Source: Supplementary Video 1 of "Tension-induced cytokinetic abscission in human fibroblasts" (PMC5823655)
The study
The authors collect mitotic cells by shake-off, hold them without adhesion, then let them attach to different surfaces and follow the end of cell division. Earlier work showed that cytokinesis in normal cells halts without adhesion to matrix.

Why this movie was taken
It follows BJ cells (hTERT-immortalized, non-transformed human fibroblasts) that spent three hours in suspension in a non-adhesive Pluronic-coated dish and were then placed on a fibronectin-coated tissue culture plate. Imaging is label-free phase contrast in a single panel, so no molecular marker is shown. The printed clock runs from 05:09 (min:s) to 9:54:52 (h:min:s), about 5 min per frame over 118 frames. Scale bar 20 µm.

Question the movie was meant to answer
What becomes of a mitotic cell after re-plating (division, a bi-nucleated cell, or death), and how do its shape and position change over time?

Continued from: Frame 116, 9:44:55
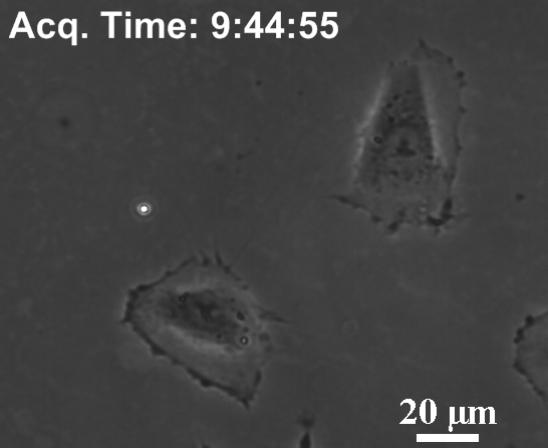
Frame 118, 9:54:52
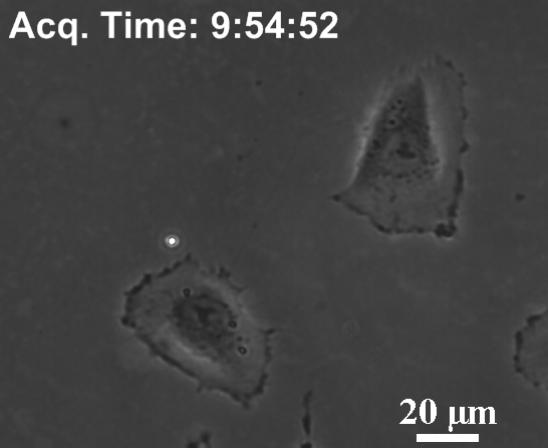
Both fibroblasts end the movie still remodelling their edges but hardly travelling. In the upper cell, the trailing apex and the lamella beside it draw in by roughly 4–6 µm, mostly after 9:49, while the lower front scarcely advances. That front first rounds out with ruffles, then by 9:54 becomes scalloped between two pointed corners, probably as adhesions and actomyosin tension oppose further actin-driven protrusion.

The sister's rear spike is gone by 9:49, as expected of a withdrawn retraction fibre. A dark, ruffled margin then forms on that same lower rear side, its nucleus stays nearly in place, and its granular body becomes more compact. My reading that its polarity favours the far side was therefore too firm.

The nuclei remain about 82 µm apart, one apparent per cell, with no visible thread. This replated cell's outcome is best read as two living daughters, not one bi-nucleated cell or death; without markers or an unplated control, the movie cannot date cleavage or prove that fibronectin attachment rescued it.

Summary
A fibroblast normally completes division by combining an actomyosin furrow with integrin-based spreading that pulls the daughters apart. This replated cell attached first as a rounded, knobbed mass (5–27 min) and then spread slowly on fibronectin (to 1:45). A nucleolus-like body in one half was clear from about 0:52 and a second, across the cleft, from about 2:45, so mitosis itself was probably over early. The two thick halves turned around each other, swinging the gap between them by nearly a right angle from 0:42 to 2:05, before it became a sharp cleft by 3:00.

Separation was not steady. From about 4:10 the daughters polarized, pivoted and slid along each other, and one released its rear at 5:44–5:49 without losing contact. They peeled apart from one end after 6:04, opened most of the remaining hinge at 7:04–7:19, and kept fine threads until about 8:10, with none across the gap by 8:35. Their probable nuclei went from about 16 µm apart at 3:45 to about 80 µm by 8:55, closing briefly from 28 to 23 µm around the 5:49 recoil. Both then kept remodelling fronts and rears until 9:54:52. Actin assembly, adhesion and myosin tension probably drove this, but none was labelled.

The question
The movie answers the fate question fairly clearly: this cell ended as two living, spread daughters, each apparently with one nucleus, rather than one bi-nucleated cell or a dead one. The 2:59:46 frame shows the cleft, 5:49:51 two abutting outlines, 8:14:47 open space between the cells, and 9:54:52 the final pair. Shape and position are also followed well, from ball to spread pair to separate migrating cells.

The mechanism is answered only partly. In earlier work BJ cells ingressed their furrows in suspension (PMC5058720), so cleavage probably preceded plating, but overlapping lamellae hide when the last link broke. The companion movies suggest that adhesion and stiffness matter: on the low-adhesion plate the rounded cells and doublets stay unspread for almost ten hours, on soft fibronectin the pair filmed is still touching at 8:34, and on stiff fibronectin the two bodies open apart by about 4:10. With single pairs on fibronectin, and surfaces that differ in several ways, this comparison is suggestive only.

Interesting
First, the daughters stayed in contact for over four hours after both had interphase-like nuclei (2:45 to about 7:10). I am confident of the contact, not its cause. A lingering bridge is favoured by earlier work: after the same three-hour suspension, BJ daughters stayed joined for 6–9 h by a septin-stabilized bridge without a midbody, until tension broke it (PMC6702736). Ordinary cell–cell adhesion could contribute. Live septin-7 with CEP55 as a midbody marker, and testing whether a photoactivated cytoplasmic protein crosses between them, would distinguish these.

Second, rear ends held while their edges grew taut, then drew in about 10 µm or more within one frame interval (5:44–5:49, and after 8:44). This probably reflects myosin tension released by failing adhesions, with moderate confidence. Paxillin imaging with traction-force measurement, plus mild myosin inhibition, could test it.

Third, early spreading had a knobbed margin that became smoother and then cornered by 3:00. This may mark a switch from blebbing to adhesion-anchored protrusion; confidence is low because 5 min sampling misses individual blebs. Second-scale imaging of membrane and actin would settle it.

